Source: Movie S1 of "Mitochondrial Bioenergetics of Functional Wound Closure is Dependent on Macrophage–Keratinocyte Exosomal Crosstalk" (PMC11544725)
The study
The authors examine exosomes exchanged between keratinocytes and macrophages in mouse skin wounds, using cell-type-specific plasmids that tag exosome proteins, and test what this exchange does in wound healing.

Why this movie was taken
It is the live-cell exosome assay with keratinocyte exosomes lacking added CD47; a companion movie uses exosomes carrying CD47. Exosomes came from the culture medium of mouse keratinocytes transfected with Krt14-promoter tetraspanin plasmids (CD9, CD63, CD81 with a GFP reporter; "K14-tetsp"). They were labelled with a membrane dye (ExoGlow-Membrane) and 10^8 particles were added to mouse macrophages called "d3" (probably day-3 wound macrophages). Single panel, LSM 880 confocal: grey is transmitted light; red is presumably the exosome dye, though the colour is not stated. No green channel is evident in the sample frames. The printed clock runs from 0 to 29.9 min over 300 frames, about 0.1 min (6 s) apart. When exosomes were added relative to time 0 is not stated. Scale bar 10 µm.

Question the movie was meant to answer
Does the exosome label become associated with the macrophages during the recording, and if so, when and where?

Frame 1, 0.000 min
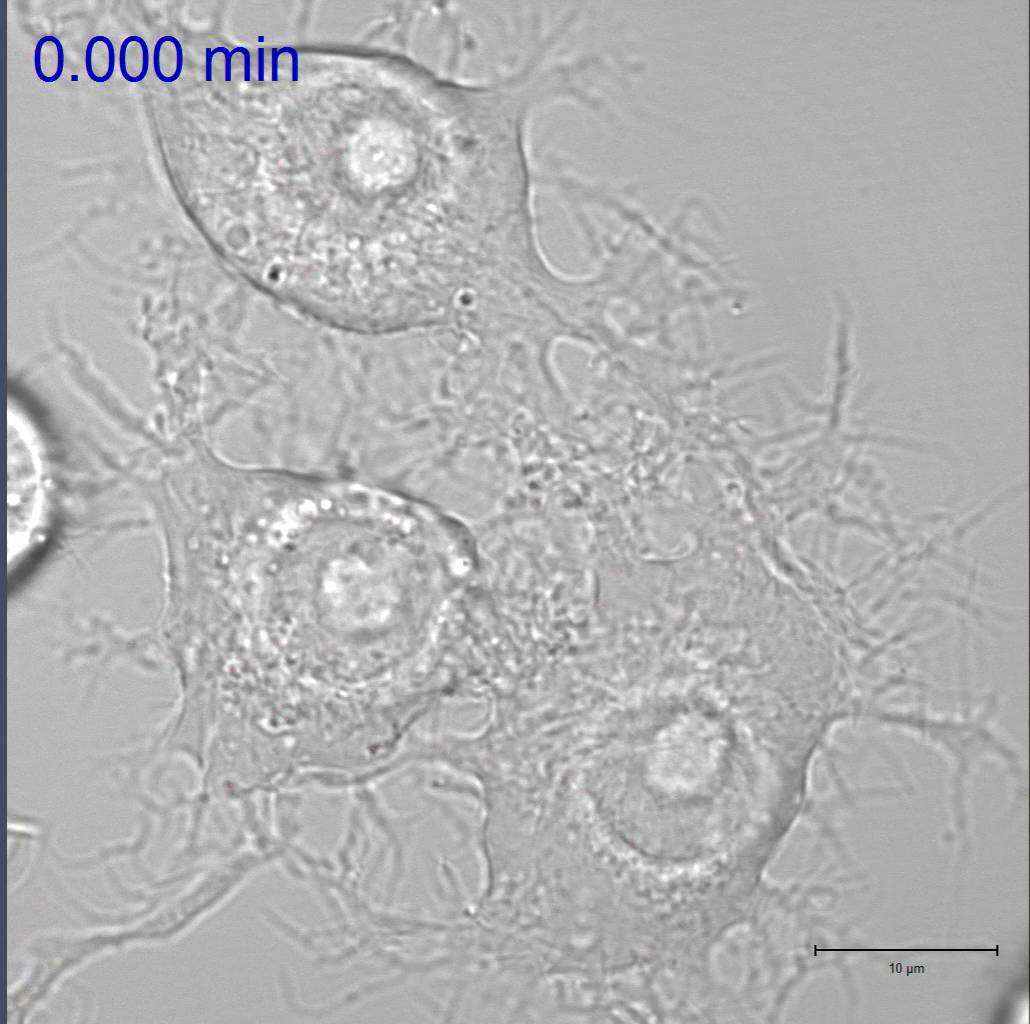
Three wound macrophages lie spread and attached, ready to sample their surroundings, but they have not yet gathered obvious exosome label. Each has a large nucleus with a prominent nucleolus and a granular cytoplasm. Refractile vesicles crowd around the nucleus of one cell in particular; they are probably endosomes, lysosomes or lipid droplets, which transmitted light cannot tell apart. Thin membrane sheets and a dense fringe of branching fibres, filopodia or retraction fibres, extend over the substrate and between neighbours, giving the cells a large surface for catching particles. A rounded, highly refractile cell nearby is poorly spread, perhaps loosely attached or dying.

In wounds, keratinocytes release exosomes that macrophages can bind and internalise by endocytosis or phagocytosis. CD47 on a particle engages macrophage SIRPα and restrains phagocytosis, so these exosomes without added CD47 test uptake without that extra brake, though they may carry some natural CD47.

The membrane dye reports where labelled exosome membrane goes, but a single exosome is below the resolution limit, and dye at a cell could mean surface binding, uptake or dye transfer. Now only scattered single-pixel specks appear, indistinguishable from detector noise, with at most a faint trace along one cell's margin. This is a low baseline, though exosomes may already be present.

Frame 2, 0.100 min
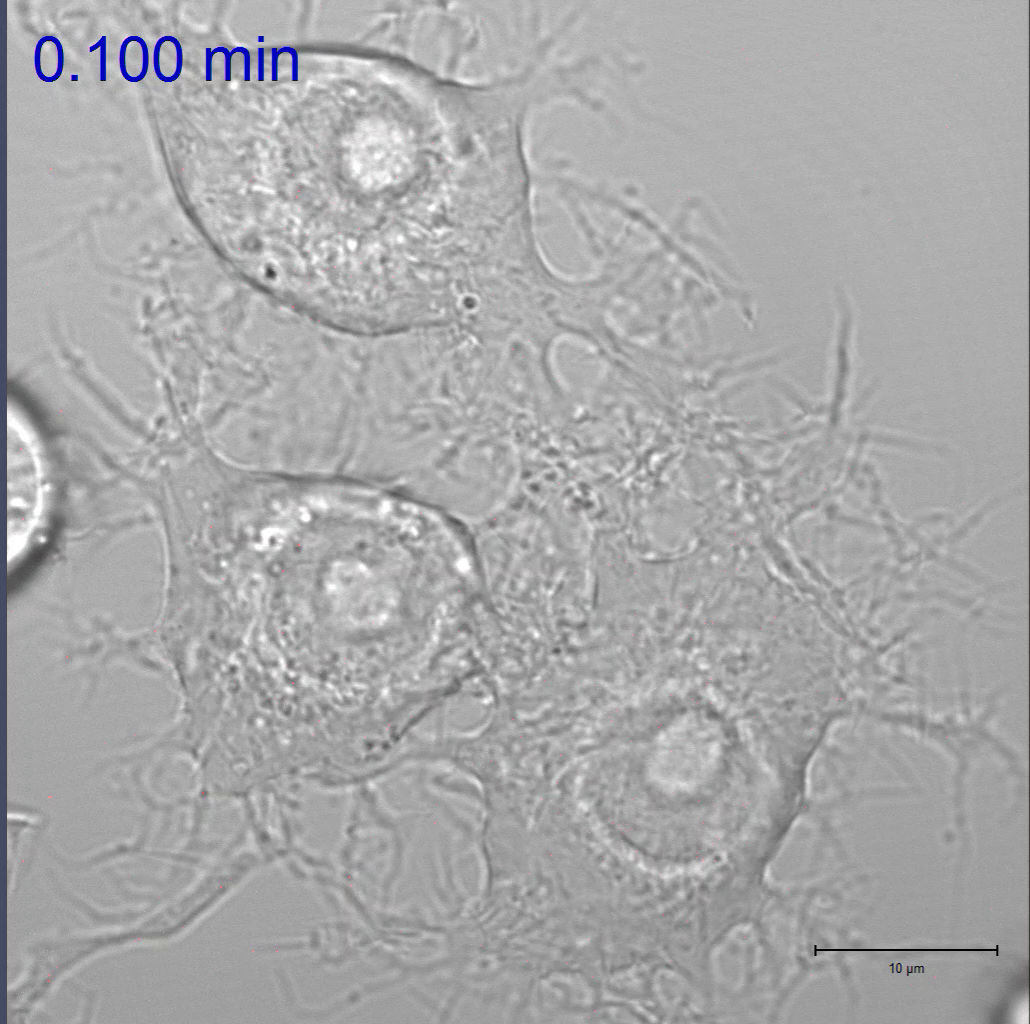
The macrophages are restlessly moving their contents and edges while staying in place, and they show no convincing gain of exosome label. Over these 6 s the nuclei and main cell outlines hold position, so nobody is migrating. The granules around the nuclei rearrange, most clearly in the vesicle-rich cell, probably through motor-driven transport along microtubules mixed with random jostling. A small focus shift could exaggerate this.

The fine processes and thin sheets between cells also change shape within one interval. This favours living, actin-based protrusions for at least part of the fringe, although passive retraction fibres can sway too.

The dye still appears only as isolated specks, over bare substrate as well as over cells, and few recur in the same place. The faint marginal trace noted earlier has not grown. A speck now coincides with a dark granule at the vesicle-rich cell's lower corner, but a single frame cannot separate a bound exosome from noise.

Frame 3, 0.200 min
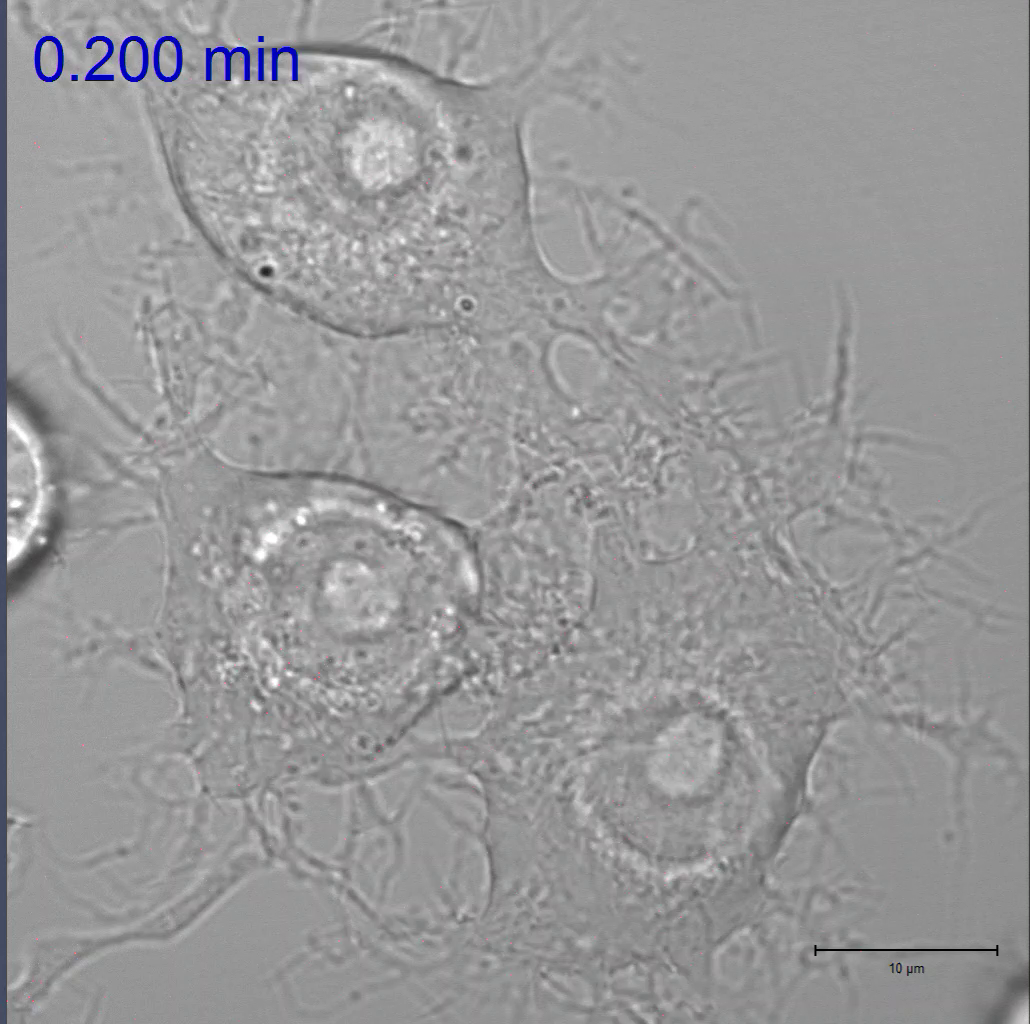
The macrophages keep remixing their vesicles while staying anchored, and none has clearly taken up exosome label. In the vesicle-rich cell, the refractile bodies beside the nucleus and the dark granules near its lower margin regroup, while the nucleus and nucleolus barely move. Motor-driven transport could cause this, but vesicles moving through focus would look similar, so single bodies cannot be tracked reliably across 6 s. The two conspicuous granules in the upper cell shift only about 0.2 µm, which fits local jostling or tethering better than a sustained microtubule run, typically several tenths of a micrometre per second or more in other cells.

The dye speck on the vesicle-rich cell's corner granule is gone although the granule remains, which weakens the case for a stably bound exosome there. Slightly more specks lie over this cell's perinuclear vesicles, but they remain pixel-sized and specks also occur over bare substrate. Noise, weak autofluorescence or early endosomal label could explain them; only persistence would favour uptake.

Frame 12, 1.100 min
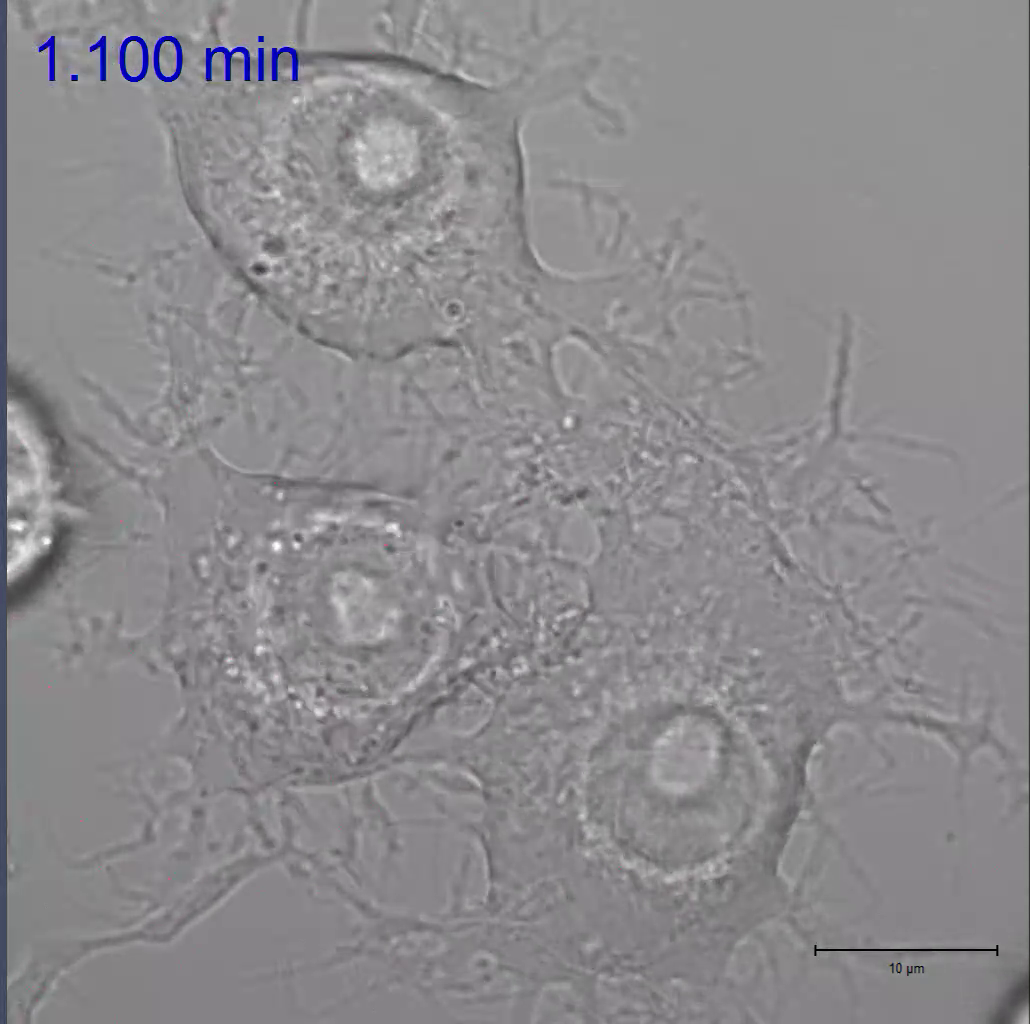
The macrophages are reshaping their cell bodies while staying anchored. The vesicle-rich cell's thick shoulder facing its neighbours loses its sharp edge, mostly in the last 20 s or so, and its cytoplasm now grades into the thin sheet beyond. It is probably flattening or spreading there; a focus change could contribute. Its refractile perinuclear crescent also breaks into separate bodies, consistent with vesicle redistribution.

The upper cell pushes its lower margin out by about 1 µm, leaving a scalloped edge that suggests local actin-driven protrusion or relaxed cortical tension. Its ring-like vesicle has moved only about 0.7 µm in 54 s, supporting confinement. The rounded cell extends a short, persistent projection toward the group, so it is probably alive, although a bleb is possible.

A faint patch of dye, larger than the earlier specks, now lies among vesicles near the vesicle-rich cell's lower margin, with a hint nearby 6 s earlier. This is a candidate for early exosome association, but it is too weak and brief to establish binding or uptake.

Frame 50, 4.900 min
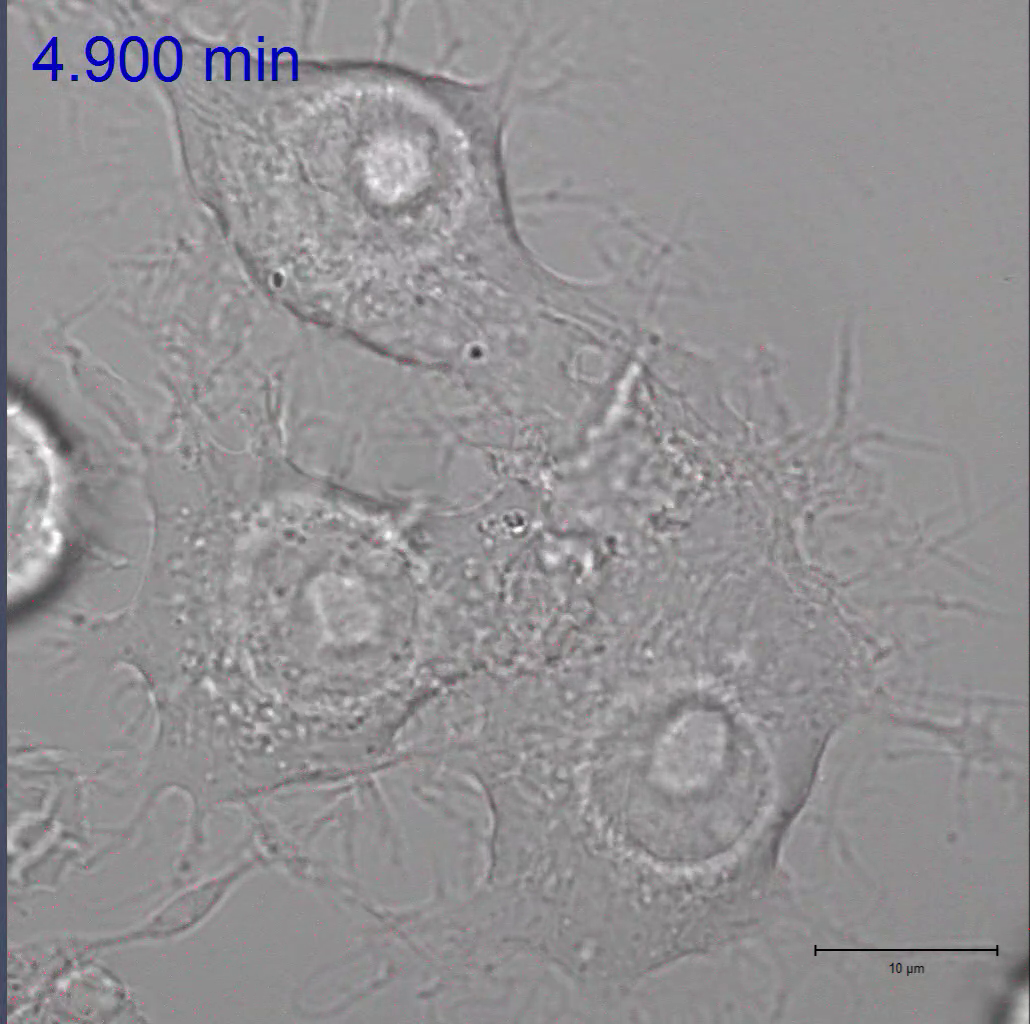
The macrophages are now ruffling and shifting their bodies. Where the three cells meet, a refractile fold about 5 µm long rises toward the upper cell, with thick folds and vesicle-like bodies nearby; it builds mainly during the last minute. Arp2/3-driven actin probably lifts this membrane. In other macrophages, ruffles can close into macropinosomes and internalise fluid and particles, but no closure is resolved here.

The upper cell carries its nucleus about 1 µm toward this contact and draws in its opposite flank, while its ring-like vesicle moves about 2.7 µm the same way. The vesicle is therefore no longer closely confined, though body movement explains part of its travel. The vesicle-rich cell keeps a smooth, concave edge toward the rounded cell, consistent with tension between adhesions. A ruffled process, probably from another cell, has entered near its outer extension.

Dye has begun to mark the macrophages. In any one view the specks are pixel-sized and some lie over bare substrate, but from about 4 min they recur along the cell contacts, most clearly between the vesicle-rich and lower cells, at roughly twice the level over substrate. Exosomes binding the surface, or dye passing from them into membrane, would look like this; uptake is not shown.

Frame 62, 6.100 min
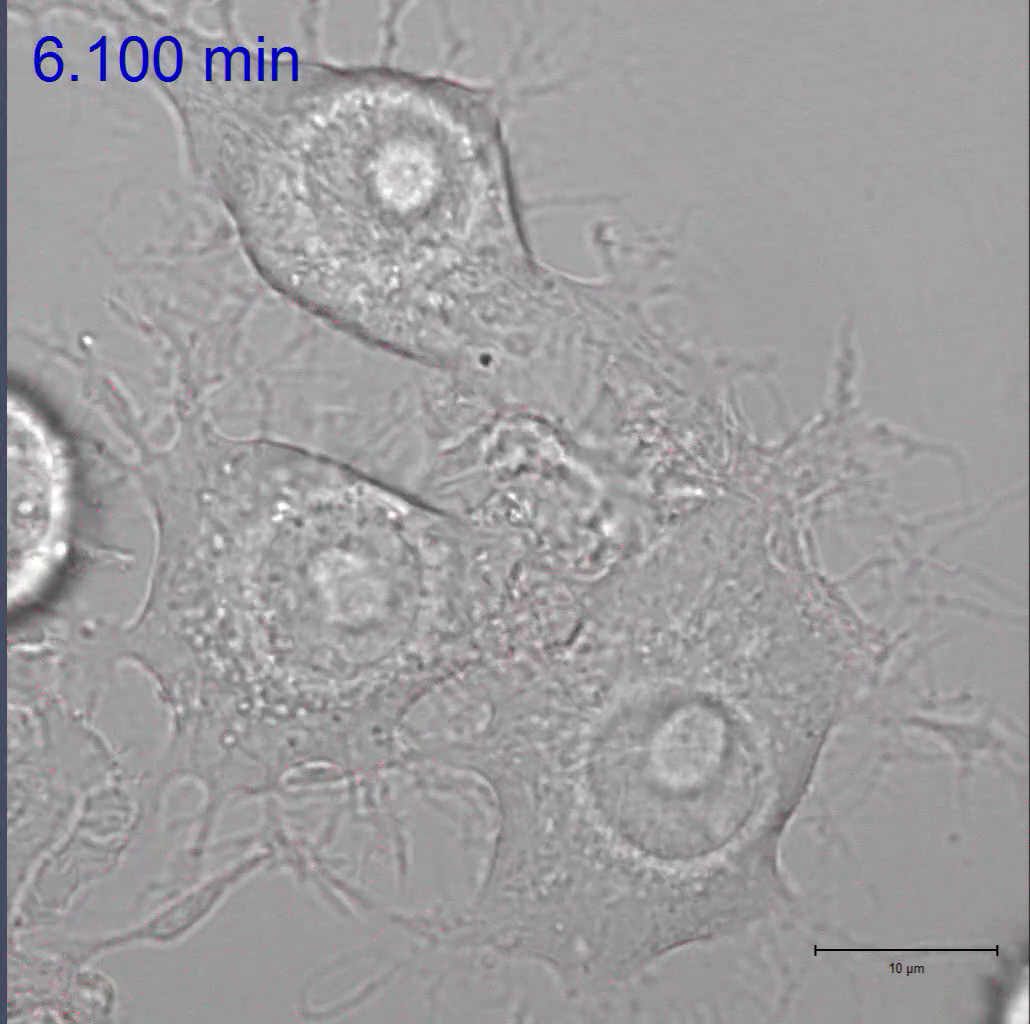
The macrophages keep their three-way contact active by turning over its ruffles. The fold facing the upper cell shortens and curls by 5.5 min and is gone by 5.7 min, while new folds rise nearer the vesicle-rich cell and form a curved, scalloped rim several micrometres long. Collapse and renewal within tens of seconds fit rapid cycles of actin assembly and disassembly. The rim could capture fluid and particles, but its curled parts never resolve into a sealed macropinosome.

The vesicle-rich cell moves its nucleolus about 1.4 µm toward the upper cell and pulls its facing margin into a long, smooth edge. Its opposite margin loses its taut line and becomes looped, probably as adhesions and tension redistribute. The upper cell draws in its flank by about 1 µm more and carries its ring-like vesicle only about 0.7 µm, much like its nucleus, suggesting mostly bulk movement.

Dye specks stay pixel-sized in each view, yet they keep returning to the same places: the contact between the vesicle-rich and lower cells, the three-way contact and the upper cell's margin. The label therefore builds along cell borders while individual ruffles come and go, which favours surface association over capture by any one fold.

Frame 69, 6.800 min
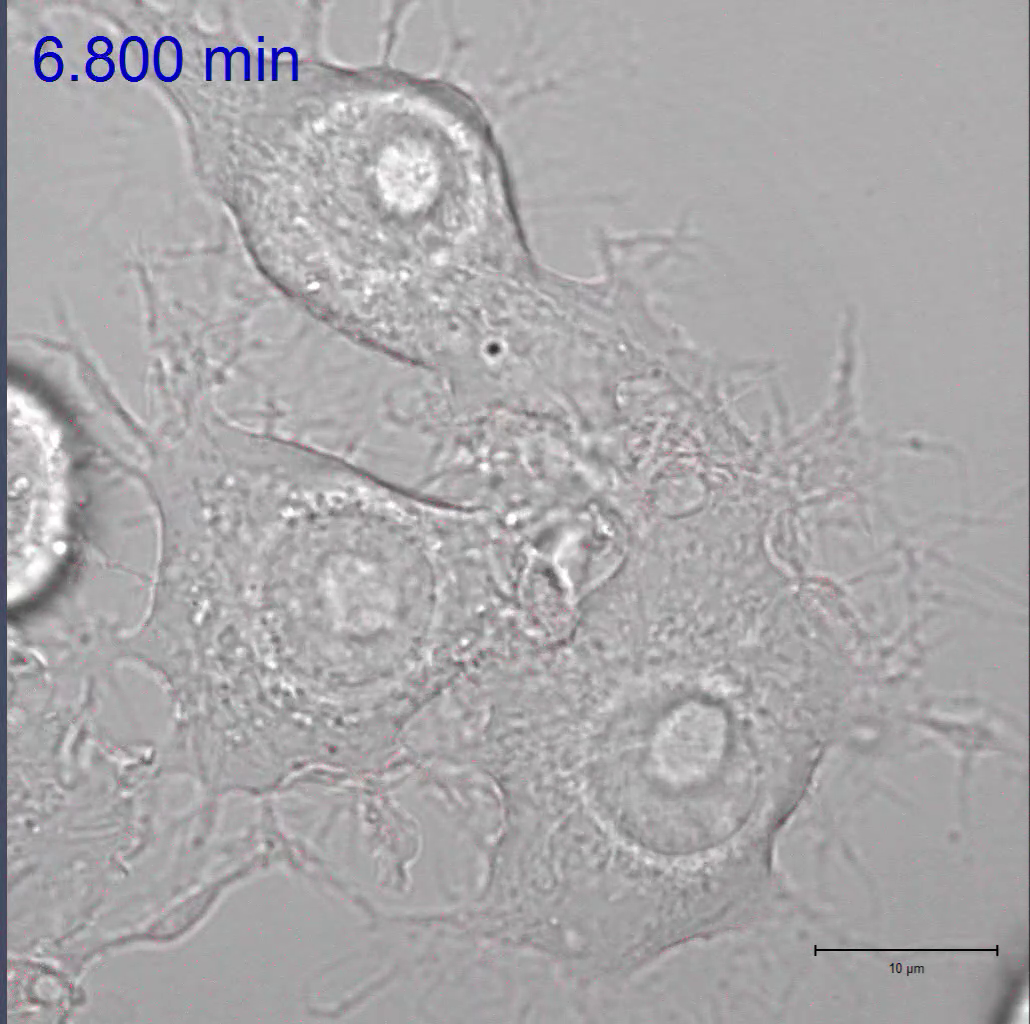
The macrophages concentrate their contact ruffling into a compact, folded structure that could become an uptake cup. The broad scalloped rim breaks up by about 6.4 min, and from about 6.6 min sharp curved folds beside the vesicle-rich cell outline a compartment roughly 3–4 µm across. This fits macropinocytic cup formation, but overlapping folds would look similar, and no sealed vesicle has moved inward.

The rounded cell again sends a thin process across the gap to the vesicle-rich cell's concave edge. The process had spanned this gap before, at 2.9 and 4.7 min, and stopped short of the edge at 6.1 min; it touches once more by about 6.5 min. Repeated extension and shortening fit a dynamic filopodium better than a bleb or a fixed tether. The upper cell smooths its angular outer shoulder and carries its ring-like vesicle about 0.8 µm back toward its nucleus, probably as local adhesion or cortical tension changes.

Dye specks collect in and around the folded compartment, at the border between the vesicle-rich and lower cells, where label has already been building at about two to three times the level over substrate. The same border was marked before the cup formed, so the cup need not have gathered it. Exosome uptake is still not shown.

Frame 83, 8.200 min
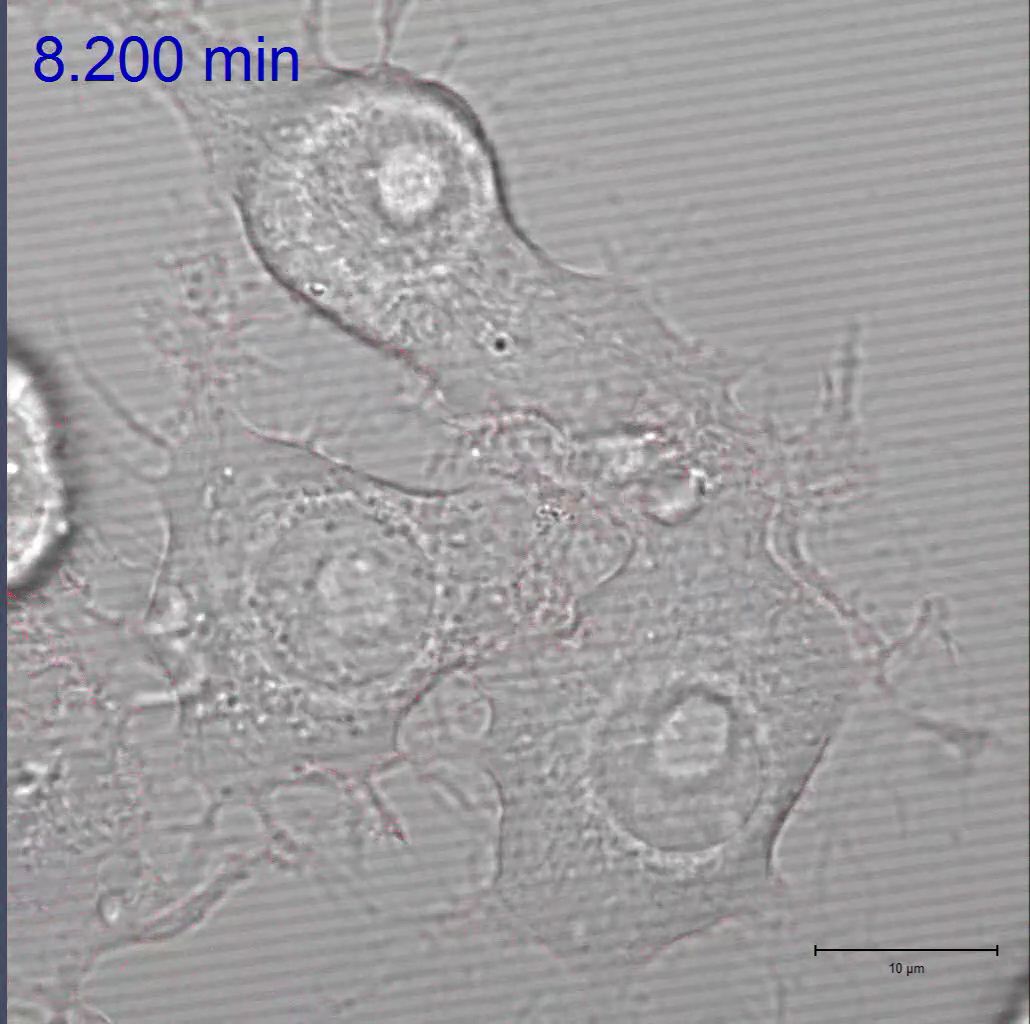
The macrophages meet their first large dye-labelled particle but do not visibly capture it. A clump 1.5–2 µm across appears outside the lower cell's outer margin at 7.0 min and tumbles a few micrometres farther out until 7.9 min. Its dye shows at 7.0–7.1, 7.5 and 7.7 min, and between those times it looks refractile and unlabelled, as expected for something drifting freely in and out of the focal plane. It is far larger than one exosome, so it is probably an exosome cluster or dye aggregate.

The candidate uptake cup shrinks by 7.0 min and is lost by 7.3 min, leaving small refractile and dark bodies near its site. Small macropinosomes are possible, but collapsed folds fit equally well. Ruffling then builds farther toward the upper cell, consistent with actin assembly shifting along the contact.

After 7.7 min, membrane crosses the rounded gap beside the vesicle-rich cell and folds against its margin. The neighbouring cell probably extends a ruffle there. Dye meanwhile keeps rising at both contacts, to roughly three to four times the level over substrate, although the cup has gone. Label therefore accumulates along the borders rather than in that fold. Stripes in the image from 8.0 min weaken fine vesicle comparisons.

